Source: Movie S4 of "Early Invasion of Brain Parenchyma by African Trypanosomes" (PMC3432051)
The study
The authors infect mice with fluorescent bloodstream-form African trypanosomes, open a small cranial window over the parietal cortex, and use intravital confocal microscopy in anaesthetised animals to examine parasites, small blood vessels and blood cells at different times after infection.

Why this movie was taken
It belongs to the day 2 observations. A C57Bl/6 mouse received 10^6 Trypanosoma brucei brucei 90-13 expressing mOrange (Tbb-O) intravenously and was imaged two days later. Parasites are red. The blood plasma marker, BSA-Alexa 647, injected to show the vessel lumen, is displayed green; blood cells exclude it and look dark. Nuclei were stained with Hoechst in these experiments (blue in other movies), but blue is not obvious here. The vessel imaged is a postcapillary venule. Single panel; 14 frames, with a printed clock running from 0.00 to 21.19 s. The scale bar is 20 µm according to the matching figure.

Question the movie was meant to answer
Two days after infection, where are the parasites relative to the vessel, do they move, and what do the vessel and its blood cells look like?

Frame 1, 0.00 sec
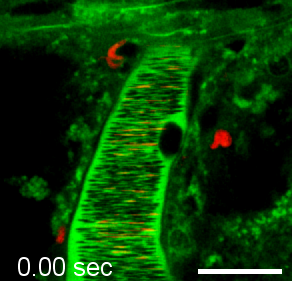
The postcapillary venule drains blood from the brain's capillaries, and its endothelium and surrounding basement membranes normally separate blood from tissue. It is also where leukocytes commonly attach and leave the circulation. Trypanosomes are flagellated, self-propelled extracellular parasites that multiply in blood; the experiment asks whether, two days after infection, they have also passed this barrier and still move.

The venule, roughly 20 µm wide, is perfused quickly: red cells exclude labelled plasma and are smeared into dark streaks because they travel during the line scan. Plasma fills a cell-poor layer along the wall. Thin mOrange streaks among the red cells are most likely trypanosomes carried in the same flow, so parasites are still circulating. One rounded, unlabelled cell, about 5 by 8 µm, sits against the endothelium without smearing, so it is probably an adherent leukocyte.

Three mOrange bodies lie outside the labelled lumen: one curved beside a dark space near the top of the venule, one lower down on that same side, close to the wall opposite the leukocyte, and one compact, several micrometres out from the vessel on the leukocyte's side. Their sharp outlines show they are not being swept by blood, consistent with extravascular parasites. Patchy plasma marker outside the vessel may reflect leakage or uptake by perivascular cells. Whether the parasites are motile needs later frames.

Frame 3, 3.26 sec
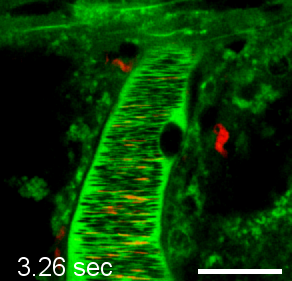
The extravascular trypanosomes are alive and motile: all three change shape within seconds while the venule wall and surrounding tissue hold still, so neither drift nor pulsation explains it. The one near the top of the venule also travels. By 1.63 s it has opened into a wavy body reaching about 10 µm across and away from the vessel; by 3.26 s its centre has moved about 4.6 µm the other way, nearly 3 µm/s, bringing it up against the outside of the venule wall below its dark space. The compact one unfolds in place into a wavy body about 8 µm long. The third extends a few micrometres along the outside of the wall and now appears as two segments, probably one undulating cell crossing the optical plane, though a second parasite is possible.

The attached flagellum probably drives this bending. In other work it beats about 18 times a second (PMC3499580), so these frames catch scattered poses and only net displacement. The compact parasite stays put, suggesting that tissue confines it, whereas the one near the top has some room to swim.

Inside the venule, fast flow still smears red cells and mOrange streaks. The presumed leukocyte has not moved despite that flow, which fits firm adhesion rather than rolling.

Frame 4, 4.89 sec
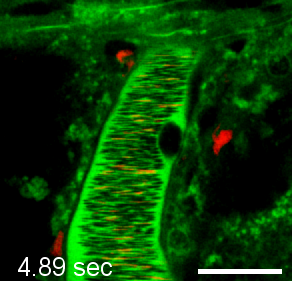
The extravascular trypanosomes keep beating and refolding, and in this interval none moves far. After its swing toward the vessel, the parasite near the top of the venule hooks into the neighbouring dark space from the vessel side, shifting only about 2 µm. That space, which excludes the plasma marker, changes from roughly round to broader while the venule wall stays put. Its outer corner loses nearly all its plasma signal although no part of the parasite lies over it, before or after. The parasite may therefore be pushing on a soft, fluid-filled compartment, although a slight change in optical section could look similar.

The parasite farther from the vessel folds back into a compact body with a thin projection, possibly its flagellar end, and still fits confinement in a tight perivascular or tissue space. Beside the wall opposite the leukocyte, the two segments are replaced by one continuous body about 6 µm long, favouring a single undulating cell. Because beating outpaces the scan, these outlines may be composites of several poses.

Blood still flows fast past the presumed leukocyte, which stays attached at the same site.

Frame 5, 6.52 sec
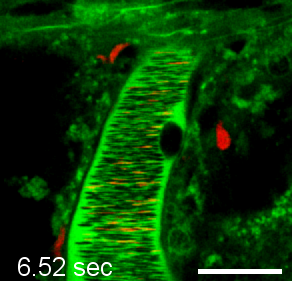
The parasite near the top of the venule re-bends from a hook into an arc along the far edge of its plasma-excluding space, with a short piece beyond that is probably the same cell leaving and re-entering the optical plane. Its centre shifts about 3 µm. The dark space changes outline with it while the vessel wall stays still, so parasite movement is a better explanation than a general change of focus, and the trypanosome may be moving in or around a soft, probably perivascular, compartment.

The parasite farther from the vessel stays in place, contracting its outline into a smooth teardrop about 7 µm long. The one beside the opposite wall straightens into a thinner, slightly wavy body along the vessel. Both still fit beating under confinement.

The presumed leukocyte holds its position, and a wedge of cell-poor plasma persists beside it, where its bulk probably deflects the passing red cells. Circulating trypanosomes still stream past with them.

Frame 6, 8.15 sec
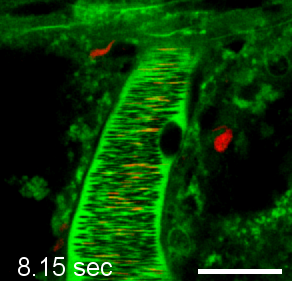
The parasite near the top of the venule pulls out of the plasma-excluding space, leaving mainly a thin end pointing back toward it. Its centre moves about 3 µm farther from the vessel, and part of the region its arc covered is now dark. Some of the space's apparent change is therefore the parasite covering and uncovering it, but not all: between 3.26 and 6.52 s the outer corner lost its plasma signal and regained it where no parasite lay over it. With the parasite leaving, the outline is now intermediate, neither as small as at 3.26 s nor as broad as at 4.89 s. That still suggests a soft compartment deformed by a parasite moving in or around it, with a small focal shift as the alternative.

The parasite farther from the vessel remains anchored or confined, its body compact while a thin, curved filament about 4 µm long arches over one end. This is probably the flagellar tip, at the cell's anterior, bending without carrying the body forward. Beside the opposite wall, the continuous body again becomes two faint segments at the same site, as expected if one undulating cell bends partly out of focus.

The presumed leukocyte stays attached in fast flow. The plasma wedge beside it narrows, so passing red cells intermittently fill this sheltered pocket.

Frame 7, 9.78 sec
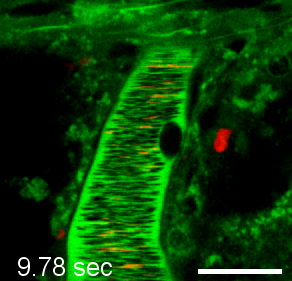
The trypanosome near the top of the venule is travelling away from the vessel. Its centre lies about 5 µm farther out, roughly 3 µm/s, its third consecutive outward step and the largest, making about 10 µm since it lay beside the wall at 4.89 s. It appears as two dim pieces, so it is probably also swimming or bending out of the optical plane. If the thin end that pointed back at 8.15 s was its flagellar tip, it may be backing away; in other work about half of persistently swimming trypanosomes move backward in closely spaced obstacles, by reversing the beat (PMC3499580), but one pose cannot settle this.

The vacated plasma-excluding space keeps the oval outline it had at 8.15 s although the parasite has now left it. Its outline changed most while the parasite was pressed in or around it, which fits deformation by the parasite, although a small change of focus remains possible.

The parasite farther from the vessel stays put, its thin filament no longer visible. Beside the opposite wall, a single short piece lies between the two former segments, as expected of one bending cell partly out of focus. The presumed leukocyte remains attached, and circulating parasites still stream past.

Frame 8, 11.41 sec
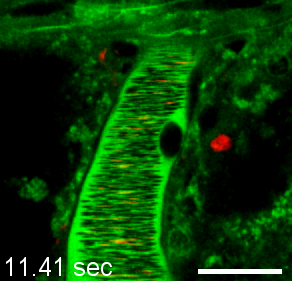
The trypanosome near the top of the venule has come back. Its brightest part now lies about 6 µm closer to the vessel, beside the plasma-excluding space it had left, while its former site is empty. Assuming this is the same cell, it moves at about 3–4 µm/s both ways, so the outward run at 9.78 s was one leg of a back-and-forth movement, not sustained departure. It could have reversed its flagellar beat, been pulled back by a still-tethered end, or turned around; frames 1.6 s apart cannot separate these. Thin fragments at the dark space and closer to the venule wall are probably parts of its bent body or flagellum crossing the optical plane.

The parasite farther from the vessel rounds up to about 5 µm without leaving its site. The one lower along the wall again shows as two short segments, repeating its earlier pose. The presumed leukocyte remains attached, and the cell-poor plasma wedge beside it widens again as flow fluctuates.

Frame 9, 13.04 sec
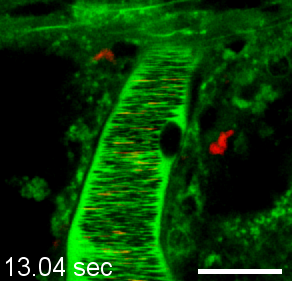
The trypanosome near the top of the venule has stopped travelling for now but keeps bending. Its centre stays within about 1 µm of its last position beside the plasma-excluding space, while the compact spot and scattered fragments give way to one arched body about 5 µm long. That fits a single cell swinging back into the optical plane and supports treating those fragments as parts of it. Its movement so far is a swing in to the venule wall, a run out, a return and a pause, more like local exploration of a small space than directed migration.

The parasite farther from the vessel unfolds from its rounded pose to about 8 µm, extending a narrow end away from the venule while its centre barely shifts. The one lower along the wall dims, its upper segment nearly gone, so it is probably bending out of focus.

Circulating parasites still stream past, one now passing through the plasma layer at the wall, and the presumed leukocyte stays attached.

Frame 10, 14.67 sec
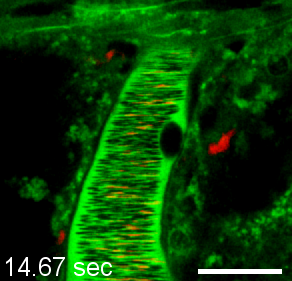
The trypanosome near the top of the venule now reaches back toward its plasma-excluding space. Its brightest part shifts only about 1–1.5 µm toward the vessel, but a thin, curved strand runs into the lower part of the space and faint pieces trail on the far side, together spanning about 8–9 µm. This is probably one bent cell crossing the optical plane. A thin end also faced this space at 8.15 s, before the outward run, which weakly favours backing out and returning over turning around, although with thin pieces at both ends I cannot tell which is the flagellar tip.

The parasite farther from the vessel straightens slightly without moving, its narrow end still pointing away from the venule. Lower along the wall, a compact 3–4 µm piece brightens between the two former segments, as at 9.78 s, supporting one cell bending through the focal plane.

More mOrange streaks cross the lumen, probably chance variation in circulating parasites. The presumed leukocyte stays attached.

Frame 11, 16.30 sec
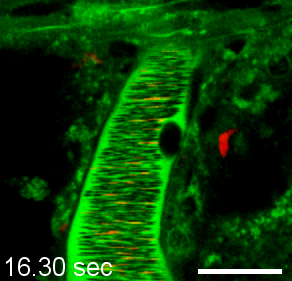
The trypanosome near the top of the venule makes a second outward run. Its mOrange body shifts about 4–5 µm away from the vessel, roughly 3 µm/s, and becomes a dim, broken body reaching back over the side it explored at 9.78 s. No part now enters the plasma-excluding space, which is again an empty dark oval. Repeated travel along the same path suggests a parasite shuttling within a limited track, through either beat reversal or a tether, rather than migrating steadily. Its dimming probably means it is also leaving the optical plane.

The parasite farther from the vessel bends into an elbow. Its narrow end stays within about 1 µm of its former place while the broader end swings about 3 µm, so the narrow end may be held and act as a pivot. Lower along the wall, the compact piece gives way to a faint one about 2 µm away, repeating the former upper-segment pose.

Circulating parasites stream right up to the presumed leukocyte's luminal side without displacing it.

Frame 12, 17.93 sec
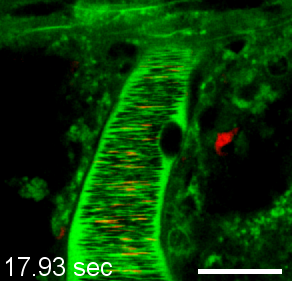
The trypanosome near the top of the venule has largely left the optical plane. Its brighter portion beside the plasma-excluding space disappears, leaving a faint fragment where its outermost part already lay at 16.30 s. Because that place was already occupied, the fragment does not prove farther outward travel; the cell has probably swum or bent above or below the section. Unlike at 11.41 s, it has not returned to the space in view, so this second run need not repeat the earlier round trip.

The parasite farther from the vessel folds more tightly, its body thickening while its lower end hooks. The narrow upper end again stays within about 1 µm, strengthening the idea that it is held while the rest bends, although which end is anterior is unclear. Lower along the venule, the remaining piece shifts about 1–1.5 µm along the wall, consistent with continued undulation.

The presumed leukocyte remains attached while circulating parasites still stream past.

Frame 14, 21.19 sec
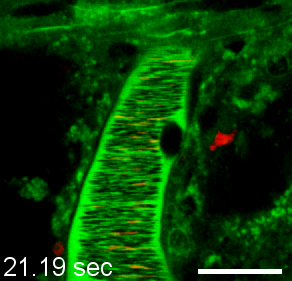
The trypanosome lower along the venule shifts along the outside of the wall, away from the top parasite. Its centre moves about 2.5 µm as a slender body, then about 1 µm more as it rounds up to roughly 3 µm, probably bending through the optical plane. This is local movement rather than escape, since it has previously occupied different parts of this track. The top parasite leaves only a very faint trace slightly farther from the vessel, consistent with being mostly out of section. The parasite farther from the vessel withdraws its hook, then pushes out a short knob toward the venule, while its opposite narrow end again shifts less than 1 µm, as expected if that end is held.

The presumed leukocyte has stayed attached for the full 21 s, while blood and circulating parasites stream past. The sequence therefore supports live trypanosomes both in blood and outside this perfused venule at day 2, but captures no crossing and cannot establish whether they lie in perivascular spaces or deeper brain tissue.

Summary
The postcapillary venule carries fast blood, with endothelium and basement membranes separating it from tissue. *T. brucei* swims by flagellar beating and can live on either side of that barrier. For all 21 s, mOrange streaks, most likely circulating trypanosomes, pass among smeared red cells, while one unlabelled cell, probably a leukocyte, stays firmly attached to the wall.

Three parasites outside the labelled lumen behave differently. The one near the top of the venule swings in against the outer wall (by 3.26 s), enters the edge of a plasma-excluding space (4.89 s), moves out about 10 µm (6.52–9.78 s), returns (11.41 s), pauses and reaches back (13.04–14.67 s), then runs out again (16.30 s) and largely leaves the optical plane (17.93–21.19 s). The parasite farther from the vessel, on the leukocyte's side, refolds throughout without leaving its site. The third undulates along the outside of the wall, shifting a few micrometres. Because the vessel and tissue hold still, the parasites themselves generate these movements, probably by flagellar beating within spaces that restrict them to different degrees.

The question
The movie answers this partly. Location relative to the lumen and motility are clear: at 0.00 s three parasites lie outside the plasma-filled lumen while others stream within it, and comparing 0.00, 3.26, 9.78, 11.41 and 21.19 s shows the outside ones changing shape or position. The venule stays open, fast-flowing and steady in width, with smeared red cells, a cell-poor plasma layer and one adherent, presumed leukocyte. The exact compartment remains unresolved (perivascular space, meninges or parenchyma), because one optical section lacks basement-membrane markers. This matters: imaging through thinned skull with another strain found extravascular trypanosomes essentially confined to the dura up to day 40 (PMC4400075). No crossing is seen, so route and timing are unknown, and without an uninfected control, infection cannot be blamed for leukocyte adhesion or extravascular plasma marker.

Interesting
First, the top parasite shuttles with net steps of up to about 3 µm/s, repeatedly returning to the same plasma-excluding space, whose outline changes while the parasite is pressed in or around it. It may be exploring a soft perivascular channel, reversing its beat as trypanosomes do among tight obstacles (PMC3499580), or tethered. The movement is clear (assuming one cell throughout), the cause uncertain, and a small focal shift could contribute to the changing outline. Fast volumetric imaging with a labelled flagellum and laminin or glia limitans markers could separate these.

Second, the parasite farther from the vessel pivots around a narrow end that stays within about 1 µm from 13.04 to 21.19 s. That end may be trapped or attached to matrix or a cell. My confidence is moderate for the pivot and low for attachment. Higher-speed imaging, followed by electron microscopy of the same site, could test it.

Third, plasma marker lies in granular clumps and faint cell-like outlines outside the vessel, with no build-up over 21 s. Clumps also surround a venule in the study's day 1 movie but are not obvious in a 5-hour one, though strain and marker conditions may differ. Perivascular macrophages may have taken up leaked albumin, or the window surgery may have caused leakage. The pattern is clear, its cause is not. Macrophage labelling, marker injection during imaging, and uninfected or thinned-skull controls would help.

